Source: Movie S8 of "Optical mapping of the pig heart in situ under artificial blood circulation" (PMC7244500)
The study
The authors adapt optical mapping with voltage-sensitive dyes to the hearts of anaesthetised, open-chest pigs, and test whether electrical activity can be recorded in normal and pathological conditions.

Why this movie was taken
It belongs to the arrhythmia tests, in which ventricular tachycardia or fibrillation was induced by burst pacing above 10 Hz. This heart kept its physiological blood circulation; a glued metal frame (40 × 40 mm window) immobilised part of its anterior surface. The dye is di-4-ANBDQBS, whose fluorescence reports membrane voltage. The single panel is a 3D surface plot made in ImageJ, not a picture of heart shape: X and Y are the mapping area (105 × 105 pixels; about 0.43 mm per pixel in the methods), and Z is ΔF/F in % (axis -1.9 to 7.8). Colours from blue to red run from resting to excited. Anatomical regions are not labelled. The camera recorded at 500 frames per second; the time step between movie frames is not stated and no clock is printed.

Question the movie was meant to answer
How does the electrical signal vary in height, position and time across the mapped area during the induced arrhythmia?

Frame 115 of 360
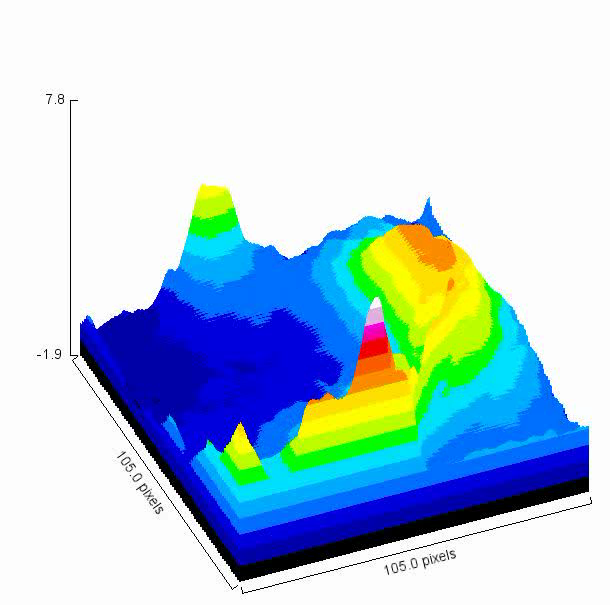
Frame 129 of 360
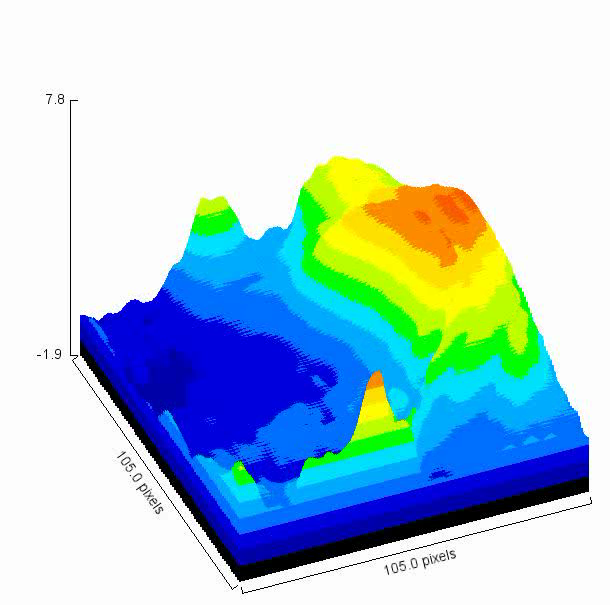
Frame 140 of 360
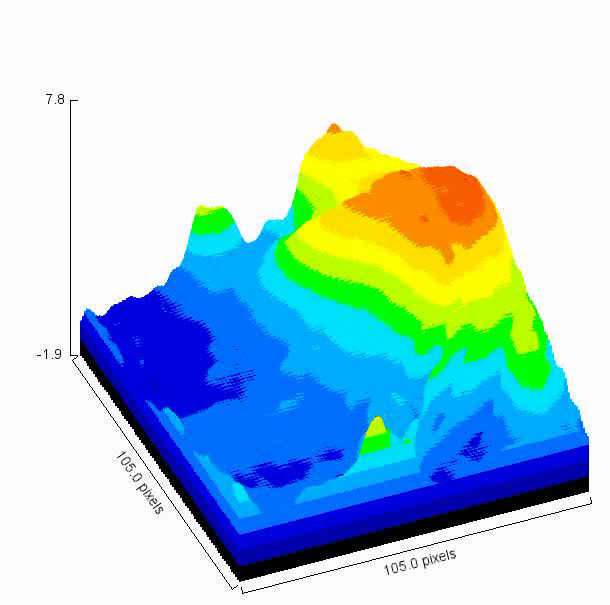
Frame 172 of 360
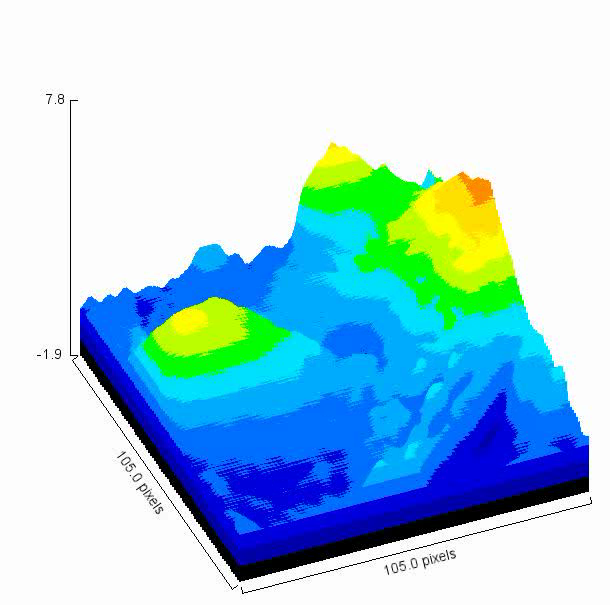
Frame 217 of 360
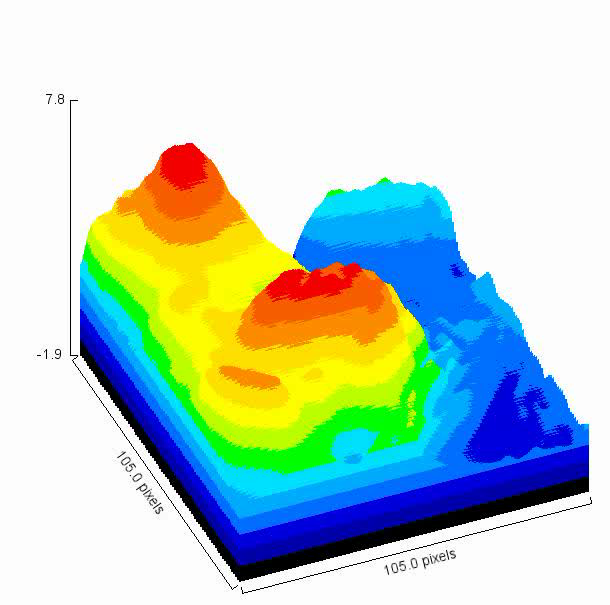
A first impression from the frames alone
A weak hump crosses the centre, waits at the side edge while growing, then nearly the whole edge fires at once. Seen: a low hump separates from the dome (154), shifts to the side edge (165-175), and grows taller but narrower with little spread (175-195). Between 195 and 206 the side edge becomes depolarised from the starting corner to the front muscle. On pass 1 comparable spread along this edge took roughly frames 1-41. Inference: this slow-then-explosive pattern suits a current-to-load mismatch that is finally overcome, or a deeper wave reaching the surface over a broad front. Established: pig Purkinje fibres run deep into the ventricular wall, so they could supply near-simultaneous breakthrough. The notes describe the pause but not the large difference in edge spread between passes.

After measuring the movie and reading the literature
A weak heart wave stalls, then relaunches fully
Once, during an induced arrhythmia in one pig heart, a weak electrical wave crossed the mapped surface, paused at one edge while growing for probably about 40 ms, and was followed by a full-height wave that spread along the edge step by step, so the edge did not fire all at once.

What cannot be tested comes first: this is one event (1 of 2 passes in S8, 0 of 2 other movies), and the file holds no depth, motion or raw-trace record. The cause is therefore inferred.

The first reader saw a weak hump cross the centre, wait and grow at the side edge, and then the whole edge fire at once. The first two parts are real. The third is not.

The plot has a fixed projection and colour-coded height, so every frame could be turned back into a map. Synthetic scenes showed that this separates a steady spread from a sudden jump.

The hump is the low continuation of the wave that had climbed the right side. It crosses leftward at roughly constant low height and at least ordinary speed. Its peak settles 8-10 px from the left edge by frame 170 and stays until about 198, growing taller while its area first shrinks. Its front boundary stands still for about 20 frames, probably 40 ms; its back boundary creeps on. The upstroke is slow at 4 of 4 sites there, though the same sites rose two to four times faster on pass 1, and 3 of 3 sites further along were alike on both passes.

From about frame 185 the raised length grows smoothly. Forward speed matches pass 1 in 12 of 12 comparisons of level and strip, which meets the reader's own refuting condition for the explosive part. The edge fills quickly because spread starts mid-edge and goes two ways. Backward speed is uncertain, being slower at X12-20 and partly hidden.

An unlisted finding is more telling. At 8 of 8 central sites the weak hump falls back, and the same tissue then rises to two to five times that height, with peaks 56-68 frames apart. The first transit was probably incomplete.

The best reading (about 50%) is a partial-thickness wave that slowly recruits more of the wall at one site. Surface current-to-load mismatch cannot be separated from it. Refractoriness is weakened because the earliest-recovered part of the edge also rose late, but the held side was the later-recovering one. Motion stays possible: the site is near the frame, where the authors warn of distortion. Nothing calls for broad Purkinje breakthrough.

The paper already offers S8 as possible intramural propagation and infers incomplete transmural activation from Fig 6b. It does not, in what I read, describe the hold, slow upstroke or return. Depth-dependent upstrokes and hidden intramural activity are known. I score it a modest new case of a known kind.

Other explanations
1. Current-to-load mismatch at the surface, finally overcome (about 22%). For: growth while the front side is held, then release. Against: the hump arrived already low and at no less than ordinary speed, and the back side never fully stopped. Can coexist with the main reading; not separable here.
2. Out-of-view path past the left edge (about 10%). For: the site is 8-10 px from the edge. Against: the maximum stays inside the field and grows continuously.
3. Motion, smoothing or rendering (about 10%). For: the paper says edge signals were distorted by contraction, and Fig 2d RV2 shows a less clean upstroke than RV1. Against: normal rise at the same spot on pass 1, orderly travel, synthetic recovery, brisk rise at the sampled S1 edge. Motion itself was not measurable in a surface plot.
4. Refractory block left by pass 1 (about 8%). For: the held side is the one that recovered later. Against: the far back part (Y5-25), which recovered earliest, also rose only at frames 190-202 (level 5).
5. Broad Purkinje-fed breakthrough: loses its premise, since firing is not near-simultaneous. A local Purkinje part at the hold site is untested.

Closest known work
Nearest, PMC7244500 (source, opened): same recordings, incomplete transmural activation and scroll waves proposed. Left as new: the timing and place of the hold, the local slow upstroke, and the weak-then-strong activation of the same tissue.
PMC9901579 (opened, passages only): sheep ventricle optical mapping; states that upstroke shape depends on subsurface wave orientation, and separates breakthrough sites from waves entering from outside the view. Differs: the passages describe no weak wave that waits and relaunches.
PMC4637469 (opened, passages only): simulated rabbit VF with hidden intramural filaments. Same class; simulation, other species.
PMC4400155, PMC6798176, PMC3917859 (not opened, search listings only): upstroke shape with the same dye in rabbit; conduction slowing and upstroke; Purkinje coupling in simulation.

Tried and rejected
Explosive or simultaneous firing: rejected by equal forward speeds in 12 of 12 comparisons and by smooth widening. Simple refractory hold: weakened, not excluded. 'Same speed both ways': dropped, since backward speed varies with strip and level. Matching S8 to a Fig 6a panel: no clear match. Left-wall colour matching was noisy and dropped. Values of 14.5 in a check are palette errors at occlusions. Searches found no closer open paper.

